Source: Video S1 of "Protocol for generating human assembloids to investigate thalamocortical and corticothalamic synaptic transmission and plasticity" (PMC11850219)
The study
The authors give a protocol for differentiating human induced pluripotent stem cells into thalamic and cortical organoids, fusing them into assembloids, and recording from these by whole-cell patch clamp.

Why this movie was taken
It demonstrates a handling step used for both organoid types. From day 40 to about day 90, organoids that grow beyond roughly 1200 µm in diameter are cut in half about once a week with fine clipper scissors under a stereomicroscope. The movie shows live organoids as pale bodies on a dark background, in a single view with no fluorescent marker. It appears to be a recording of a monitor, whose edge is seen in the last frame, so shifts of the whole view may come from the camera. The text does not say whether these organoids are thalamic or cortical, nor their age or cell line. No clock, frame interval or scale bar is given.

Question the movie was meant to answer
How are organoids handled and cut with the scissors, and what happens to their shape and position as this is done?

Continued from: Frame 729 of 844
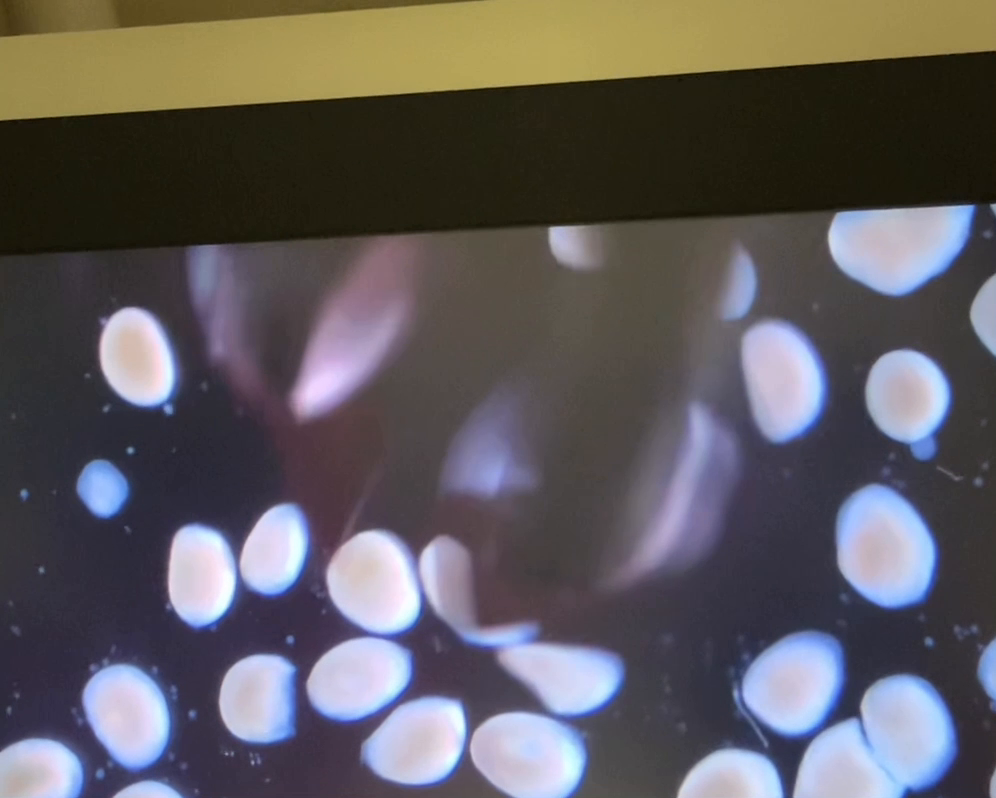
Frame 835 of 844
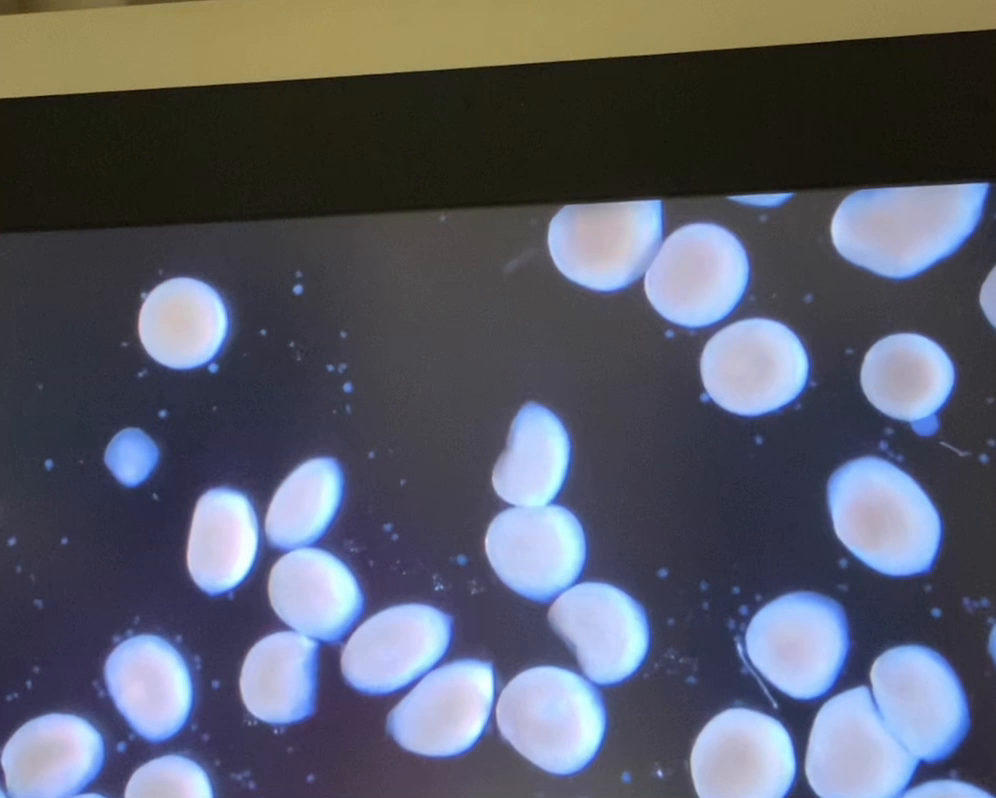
The pushed organoid has been divided. It stayed whole between the open blades, with one side briefly flattened beside the metal, then gave way quickly as they closed. One compact piece, probably a half, dropped beside the older flat-faced half. The other apparently came to rest on the pale central piece, giving it a seam and then a stacked outline, before sliding off as a kidney-shaped body. Both pieces move as blocks, so adhesion and matrix away from the cut still hold, and the temporary overlap was not fusion.

With the scissors gone, the pale piece is round and its neighbour is again indented, confirming that their hook and wedge shapes were optical or blade cover. Uncut organoids are rounded too. Older halves keep corners, flat or concave faces, so rounding has not visibly begun. Fine debris lies around the pieces, some probably torn tissue, but no large cell cloud appears. Halving shortens the diffusion path to the interior, although neither oxygenation nor survival can be judged here.

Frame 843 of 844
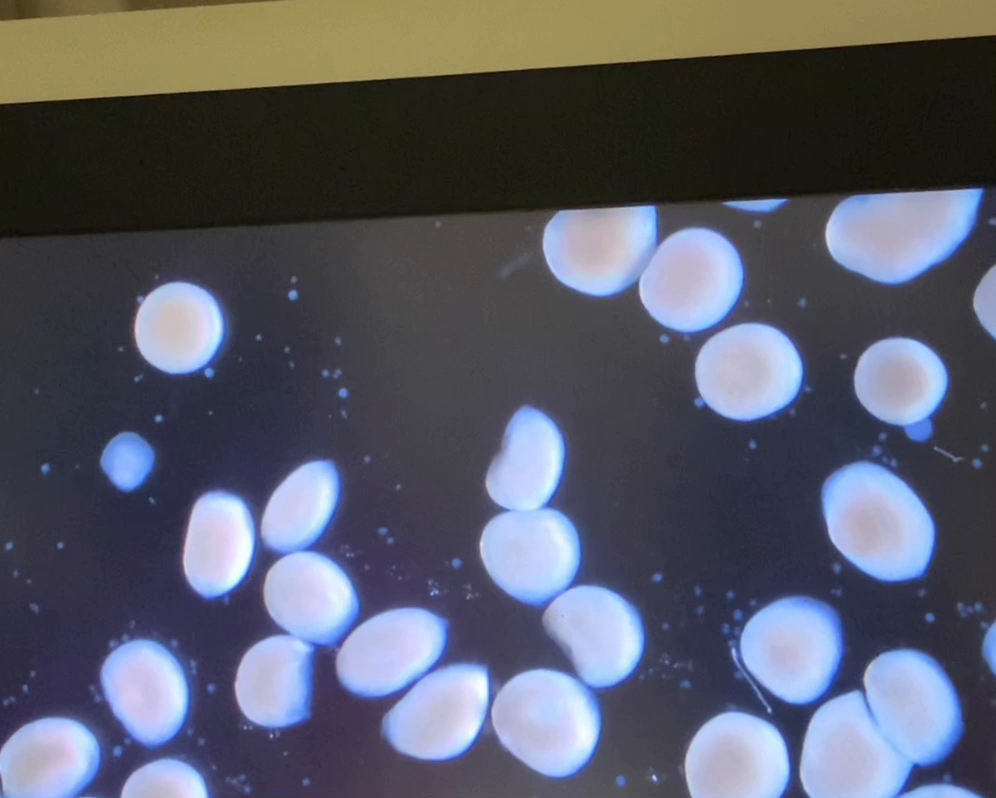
The organoids and cut halves did not visibly change: with the scissors gone, every piece keeps its outline and its spacing from its neighbours, and the debris shifts together with them, as expected from camera movement. The medium has therefore settled, and the pieces rest on the dish without drifting.

The halves also show no further recoil. Flat, concave and pointed sides persist, so cell adhesion and matrix now hold these shapes without the blades, and any fast elastic response to cutting was probably over before this interval. In other aggregates, rounding by cell rearrangement takes hours or longer, so its absence here is expected.

Several halves touch one another or rounded neighbours, but their borders remain distinct. In assembloid work, prolonged contact can lead to fusion, so these pieces might rejoin if left together; this interval is too short to test that, or to show healing at the cut faces.

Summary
The organoids behave as soft, cohesive balls of living neural tissue. Cell adhesion and matrix probably hold them together. Without vessels, they depend on diffusion, and in other brain organoids cells more than a few hundred micrometres deep are poorly supplied (PMC13230137), so halving shortens the path from medium to interior.

There is no clock, so times are frame numbers. By my reading, five organoids were divided: the larger central one (127–141), the smaller central one after an apparent second bite (213–281), a third after repeated bites (361–467), and two that were first pushed into place (505–623 and 729–835). The final tally supports this: five original organoids are gone, and ten pieces lie in the centre at frame 843.

Pieces moved as blocks, sometimes carried by the blade or stirred medium. One uncut organoid was also swept from its group to the far cluster, leaving a translucent bud behind (317–353). No large cell cloud appeared. Flat, concave and pointed sides persisted, while several pieces still look round, perhaps because they are hemispheres seen face-on. Rounding, fusion and healing were not seen, nor could oxygenation or survival be judged.

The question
The movie answers this partly. Open blades are placed around an organoid, sometimes after a tip pushes it one to two widths or so toward the work area, then closed and reopened, repeatedly if needed. Frames 1, 141, 505 and 843 show the change from rounded organoids to flat, concave or pointed pieces. Frames 127–141 show one half shooting away, 269–281 a second bite, and 467–517 and 691–835 pushing and displacement. Uncut organoids away from the tools keep their arrangement, and touching neighbours part without a strand when a blade moves one of them (307–325, 485–505).

The actual moment of separation is usually hidden by blades, blur and the distorted liquid surface, as at frame 381, where a bitten organoid and an older half appear as one drawn-out shape. Size, force, cutting time, organoid identity and later recovery remain unanswered.

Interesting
1. Some organoids resisted a single bite: the smaller central one stayed as two joined lobes before dividing (213–281), and the third stayed as one notched mass between bites (381–453). This could reflect tough matrix or neurite bundles, or simply incomplete blade closure. I am moderately sure of the bridges, unsure of their cause. Indentation tests, matrix and neurite staining, and cuts after mild matrix digestion would help.

2. Cut pieces kept corners while others looked round (843). Rounded pieces may be hemispheres lying on their cut faces; true reshaping seems too slow. I am moderately sure. Side-view imaging, then hours-to-days time-lapse with and without myosin inhibition, would separate orientation from active rounding.

3. Small bodies and buds look more translucent than the other tissue (1, 381, 843). One bud at an organoid's edge (1–295) stayed behind when the blade swept that organoid away (317–325), so it was weakly attached or only touching. They could be less dense outgrowths, cystic or non-neural tissue, or debris. I am fairly sure that the bud was left behind, and unsure what it is. Sectioning with neural, choroid plexus and mesenchymal markers, plus a viability stain, would test this.

